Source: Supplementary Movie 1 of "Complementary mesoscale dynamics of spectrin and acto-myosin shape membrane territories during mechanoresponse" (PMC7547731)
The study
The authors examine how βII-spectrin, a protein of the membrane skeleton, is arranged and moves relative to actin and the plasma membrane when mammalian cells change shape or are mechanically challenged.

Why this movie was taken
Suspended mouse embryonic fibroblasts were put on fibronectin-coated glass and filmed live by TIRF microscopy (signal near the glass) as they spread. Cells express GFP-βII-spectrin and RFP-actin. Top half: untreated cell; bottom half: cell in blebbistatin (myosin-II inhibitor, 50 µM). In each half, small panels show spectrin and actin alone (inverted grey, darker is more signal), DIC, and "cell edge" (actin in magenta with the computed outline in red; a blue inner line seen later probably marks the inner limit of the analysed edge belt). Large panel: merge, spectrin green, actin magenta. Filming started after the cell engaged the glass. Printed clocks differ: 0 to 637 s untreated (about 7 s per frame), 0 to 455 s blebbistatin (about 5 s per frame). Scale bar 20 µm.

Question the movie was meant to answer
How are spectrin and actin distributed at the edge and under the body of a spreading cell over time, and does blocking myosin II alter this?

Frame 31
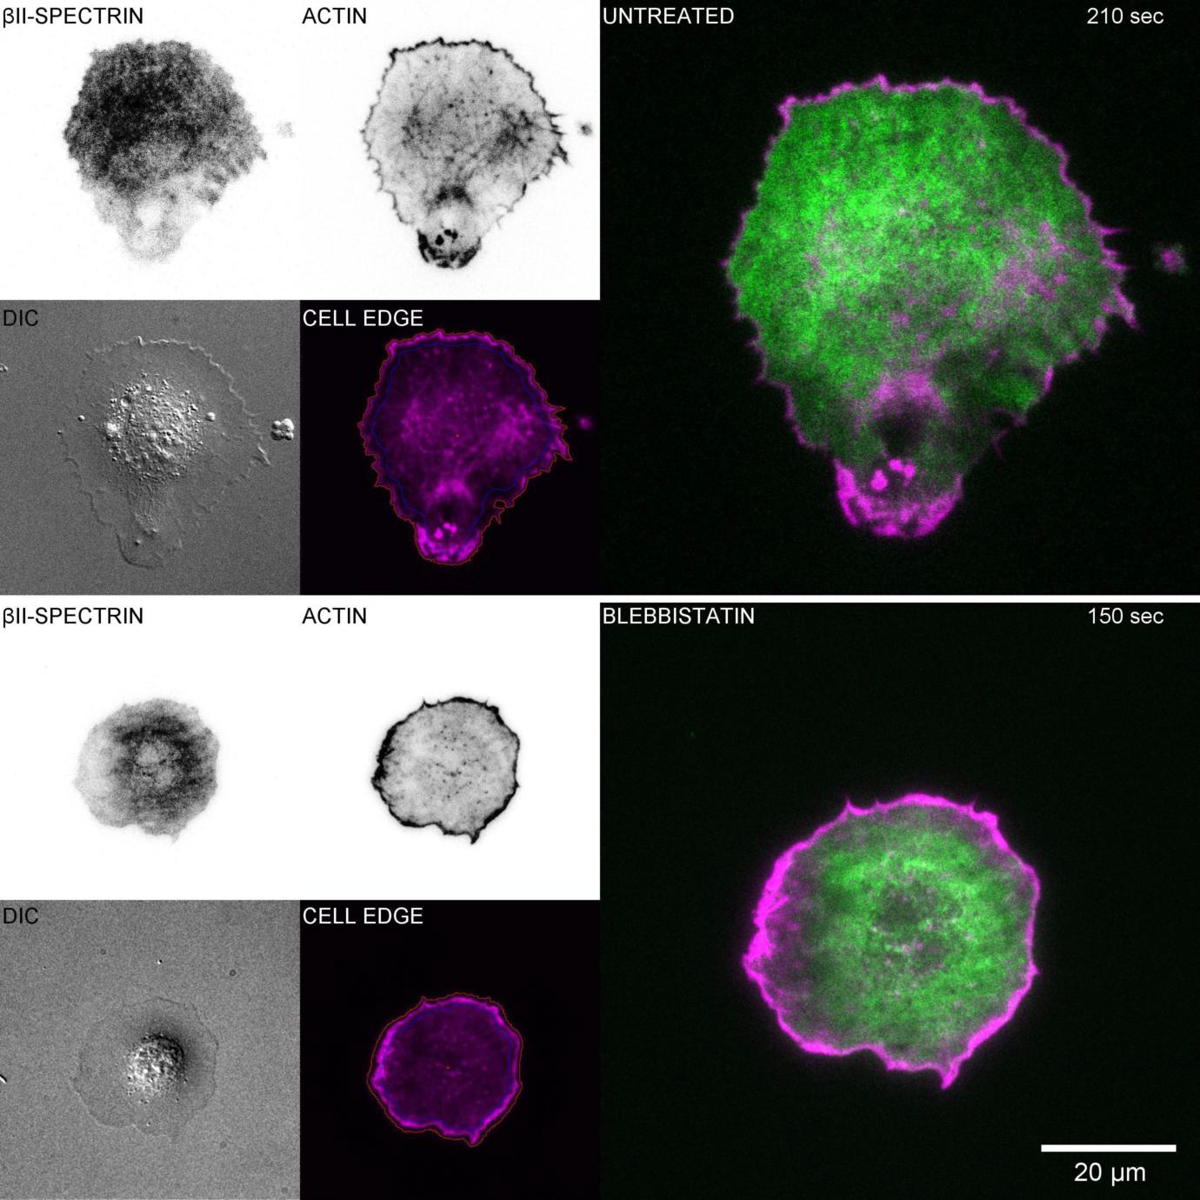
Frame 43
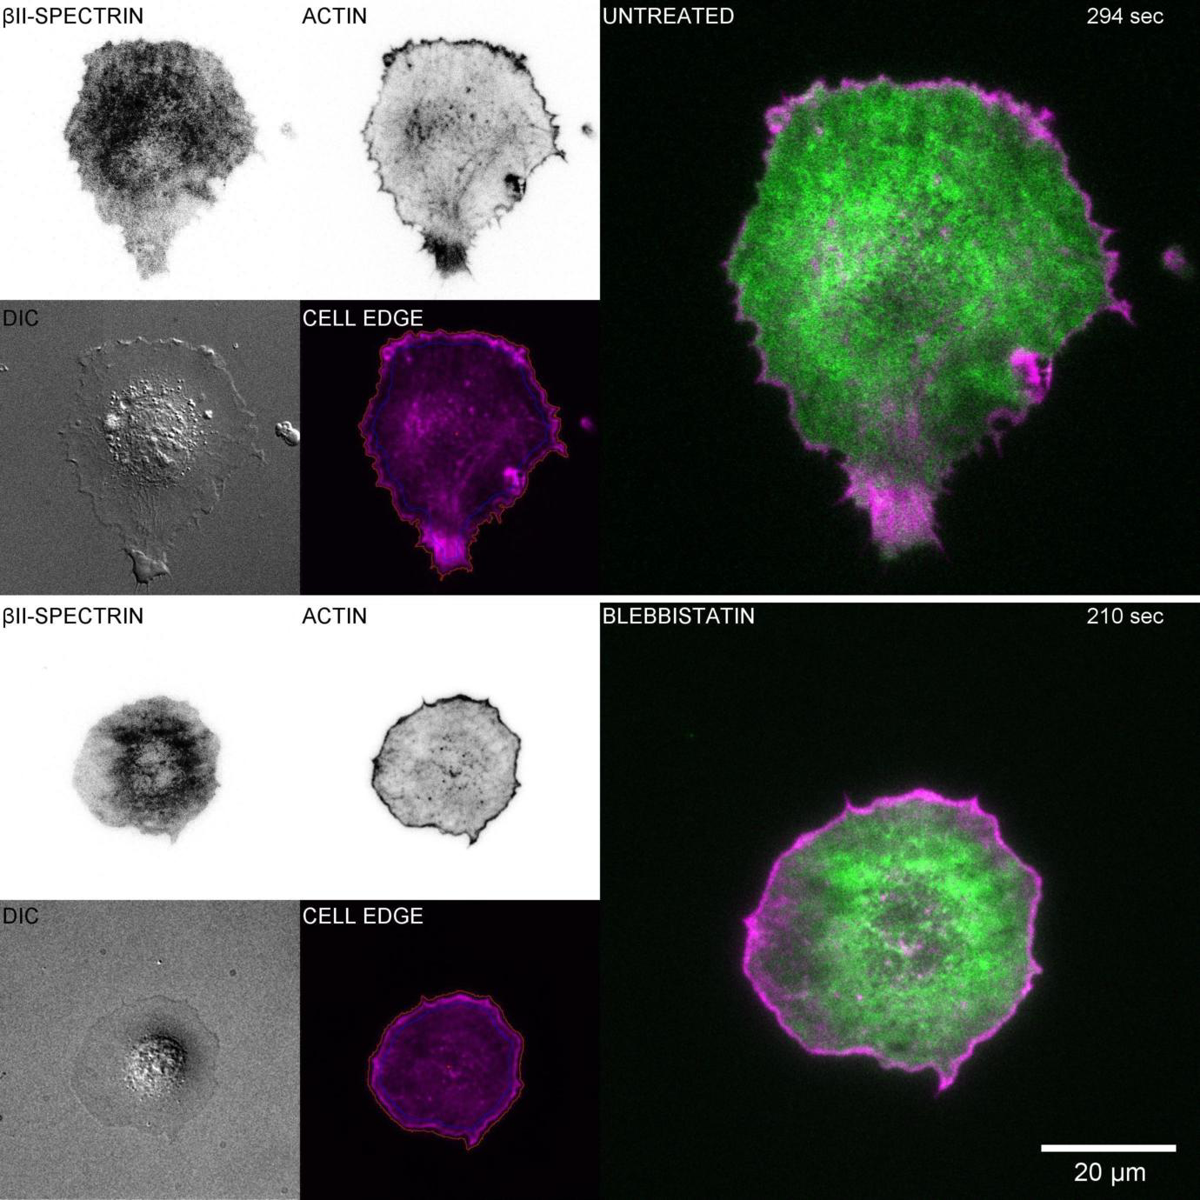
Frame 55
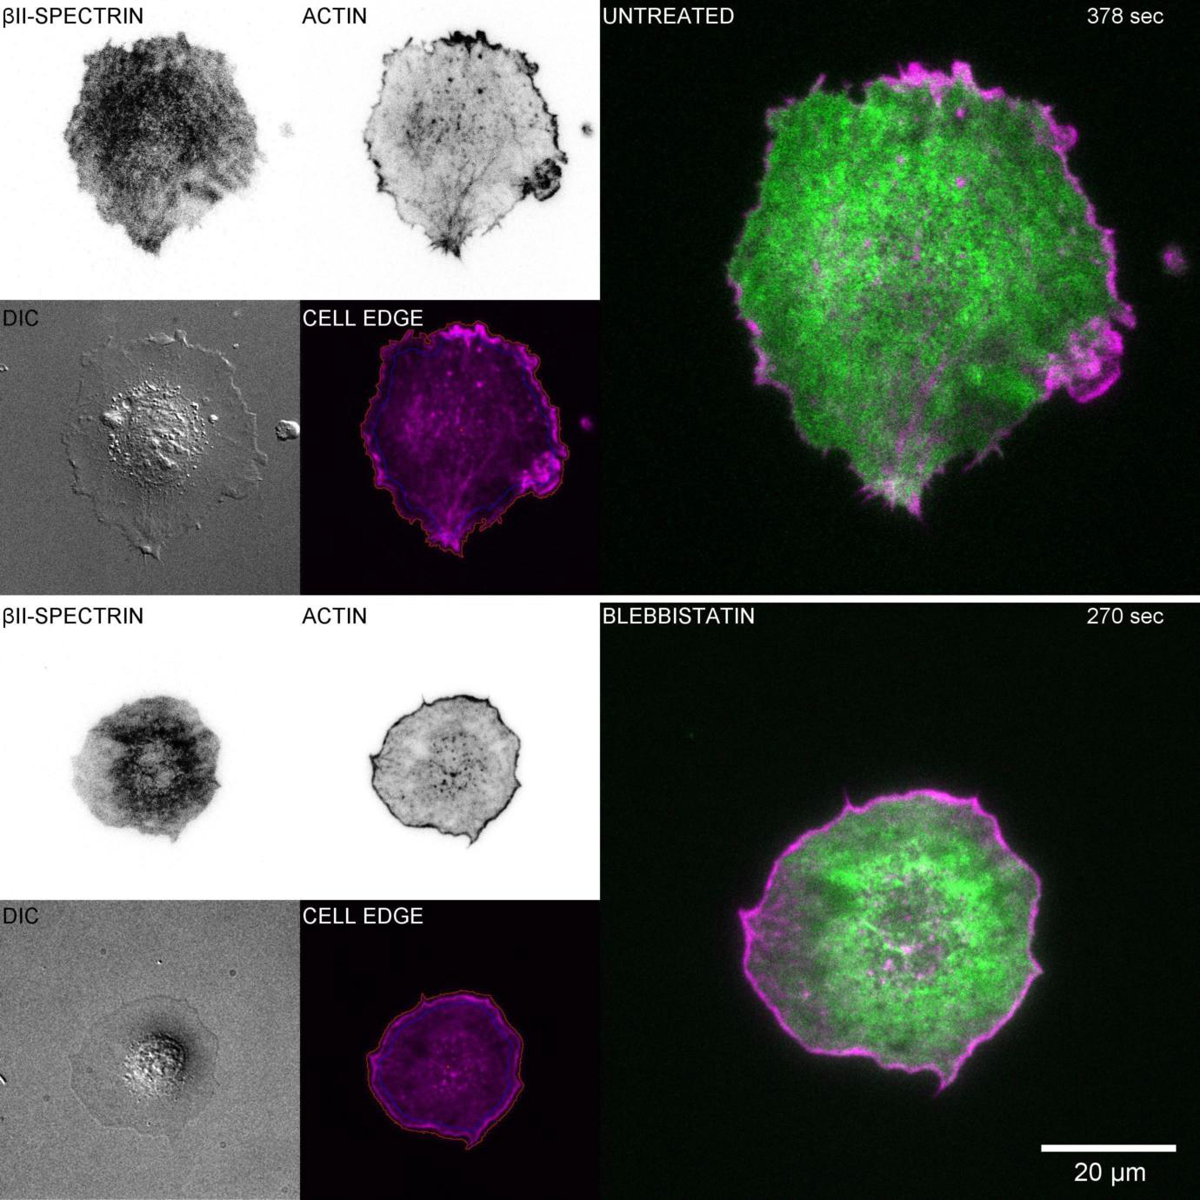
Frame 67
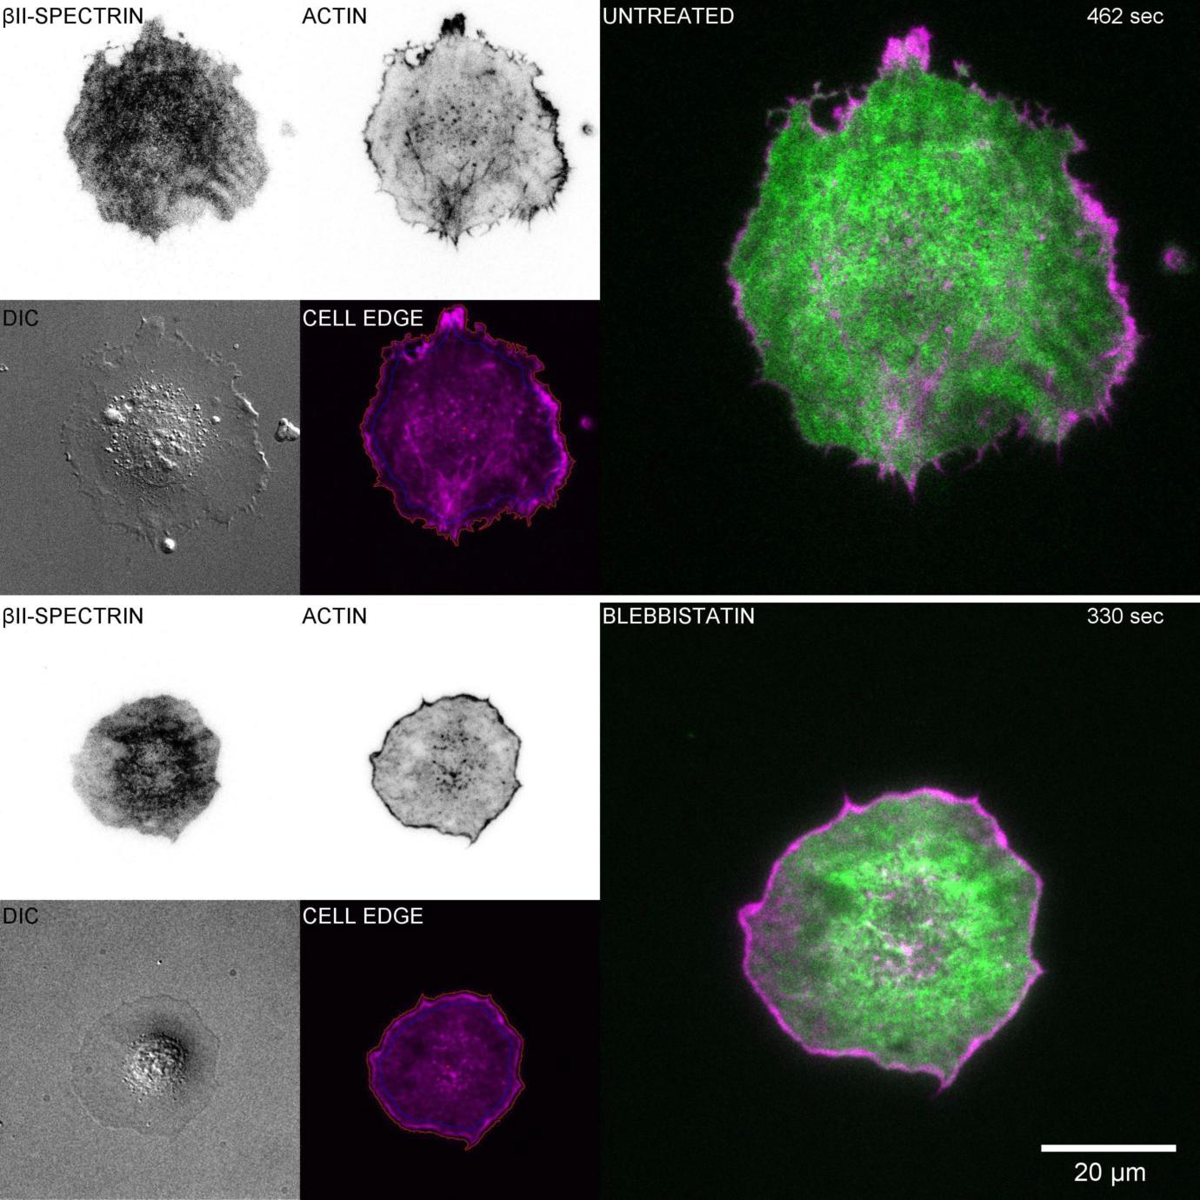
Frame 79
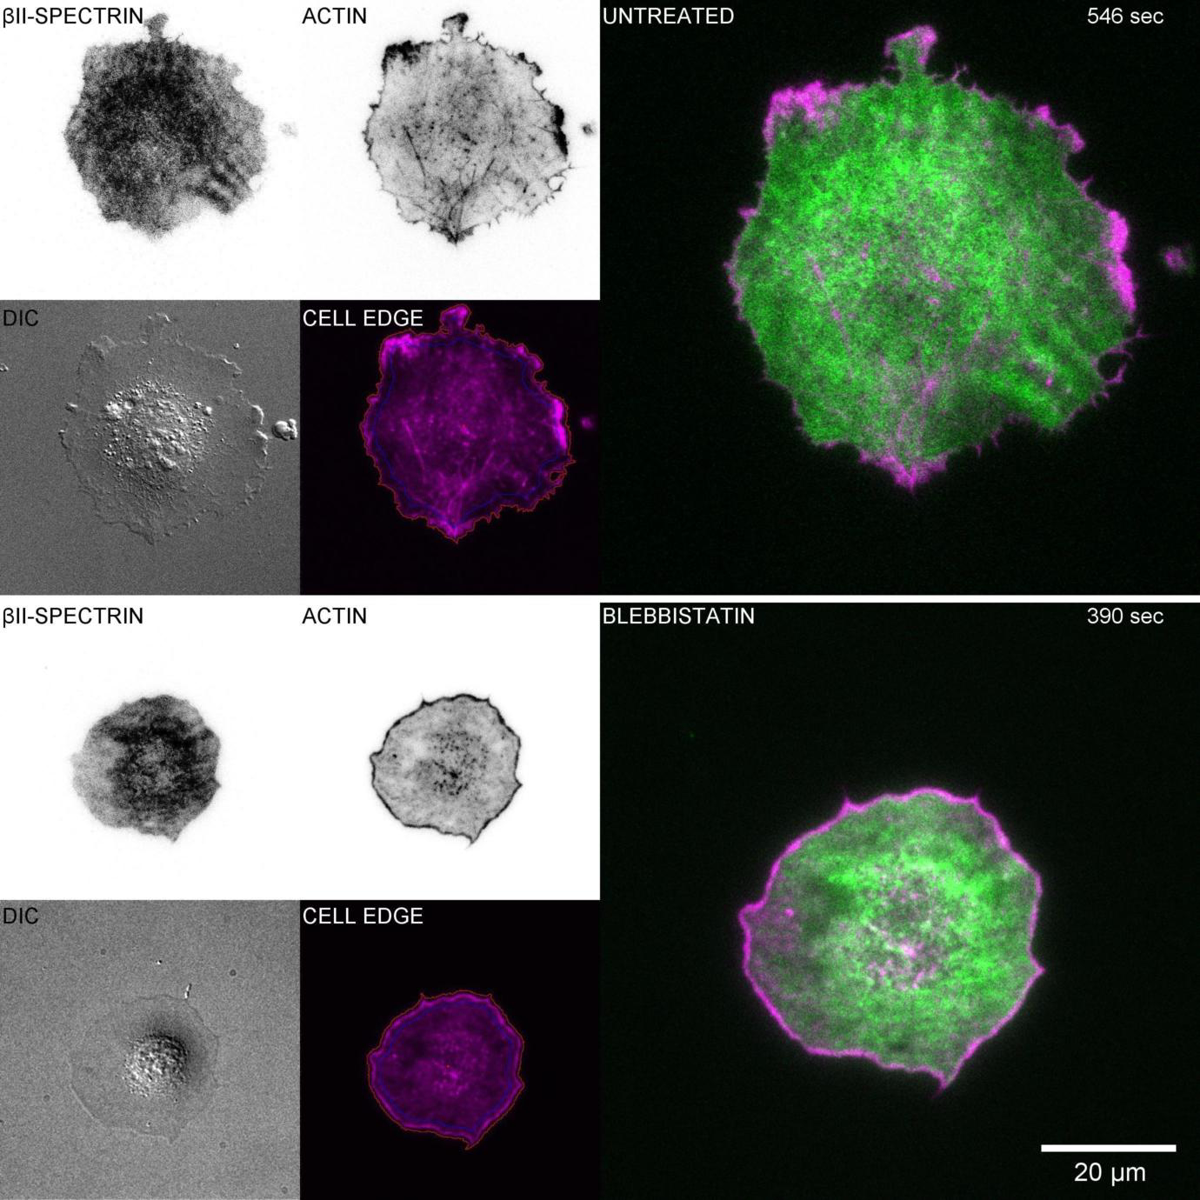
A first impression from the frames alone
Spectrin bands recur on one flank and may predate the ruffle said to produce them. Seen: alternating spectrin-rich and spectrin-poor stripes sharpen from about 434-462 s and persist to 637 s, with actin puncta lying in a poor stripe. Rereading the sheets, a coarser striping seems present along the same flank at about 182-231 s, just after its first lobe stalled, and a bright spectrin patch next to it lasts through most of the film. This revises the note that the bands form only after the ruffle spreads. Inference: local anchors (adhesions, actin ribs or membrane pleats) may template where spectrin re-enters, leaving a spatial memory across protrusion cycles. Lack of actin dimming in the stripes argues against height alone, but a fold carrying extra actin remains possible.

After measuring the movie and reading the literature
Spectrin stripes stay fixed; uneven lighting likeliest cause
In one filmed cell, stripes in the spectrin signal stay in the same places from early spreading to the end, and three return where the cell edge had pulled away and come back; uneven laser light is the likeliest cause, but this has not been tested directly.

What is missing comes first. No image of the bare illumination, no stage shift and no membrane dye exist, so the cause of these stripes cannot be settled. Two tests that could be run went against the optical account I favour: actin shows no displaced set of bands, and cell-free glass shows no clear fringes.

What is seen, in one cell: alternating bright and dim spectrin bands on one flank that hold their place. In the inner strip, five of five peaks at frames 26-33 lie within 2 px of their late positions, and four are found within 5 px at frames 11-18. Farther out, the edge withdrew and returned once; three bands were lost and reappeared within 4 px. The first reader was right that the bands predate the ruffle. The sharpening at 434-462 s is mostly brightening: fractional contrast in the inner strip hardly changes while the signal rises 2.5-fold.

Why they are fixed is inferred. I put uneven 488 nm illumination at about 50%. Near-constant fractional contrast suits a multiplicative pattern, and the spacing shrinks across the flank as in ring fringes, though five peaks are few. Directional spectrin texture exceeds actin in three of twelve cells, two of them in blebbistatin, and shares nearly one image direction. Conventional TIRF is known to give irregular fields.

The measurements against it are real. Nine of twelve cells, including this one taken whole, lack that excess, and the flank bands point in another direction. Actin is also static over time, nearly as much as spectrin in the blebbistatin cell. On return the contrast climbed from 0.61 to 1.04 of final over about 40 s, which resembles assembly as much as optics; actin filling the ruffle could also mask the pattern. A hole opened on a dark stripe. In Movie 5, similar bands are not decisive, because a shifted comparison fits equally well.

A glass-fixed cause and a cell-borne template keep about 20% each. Because inner band ends mostly stayed covered, a surviving cortical structure could have re-extended outward. Spatial memory is therefore neither shown nor excluded.

The paper shows the stripes in Fig. 2b and persistent streaks in Figs 2d, 2f and 4e without comment in the captions or passages I read. A flat-field check is advisable before reading fixed spectrin streaks in these kymographs as biology.

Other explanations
1. Glass-fixed cause (uneven fibronectin, residue) setting adhesion or membrane height: about 20%. For: fixed position, hole on a dark stripe, positive actin correlation near the edge. Against: chirped spacing; no actin dimming across the rest of the flank. Glass and camera did not move relative to each other, so this cannot be separated from illumination here.
2. Cell-borne template (adhesions, actin ribs, folds), the first reader's reading: about 20%. For: actin puncta in a dark stripe; the inner ends of the bands mostly stayed covered, so they could re-extend outward; the roughly 40 s recovery is compatible with the paper's FRAP half-time of 41.7 s. Against: no consistent spectrin-actin anticorrelation; no adhesion or membrane marker.
3. Scattering by the cell body: about 5%. Should move with the body; the bands did not.
4. Other, including processing: about 5%. Noise is excluded by the shift nulls.

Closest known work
Nearest opened: PMC4550233. It shows that stationary-spot TIRF at 488 nm gives an irregular field from scattering and diffraction, on a rhodamine film. Same: a fixed optical pattern under TIRF. Differs: other instrument, no spectrin, no cell retracting and returning. Left as new if the bands are optical: nothing biological, only a caution for this dataset.
Source PMC7547731 (opened): plots the streaks without comment in what I read.
Abstracts only: PMC5132149 and PMC11236984, laser fringes disturb intensity measurement; PMC12699370, spectrin enriched on flatter membrane, relevant to the fold rival; PMC11231315, spectrin meshwork densities in fibroblasts. None of these abstracts mentions bands that return in place.

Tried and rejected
Spectrin-actin complementarity in the stripes: inconsistent. Actin as a displaced copy of the fringes: not found. Fringes in cell-free background: inconclusive. Movie 5 bands as independent proof: a periodic shift matches equally well. Whole-cell texture with irregular masks pointed to five cells, but masks can impose direction; with circular masks three remain. Full contrast on arrival, from my first draft: withdrawn, since the earliest pixels were partly never uncovered. Claim that stripes form at 434-462 s: rejected. A check failed with a script error.

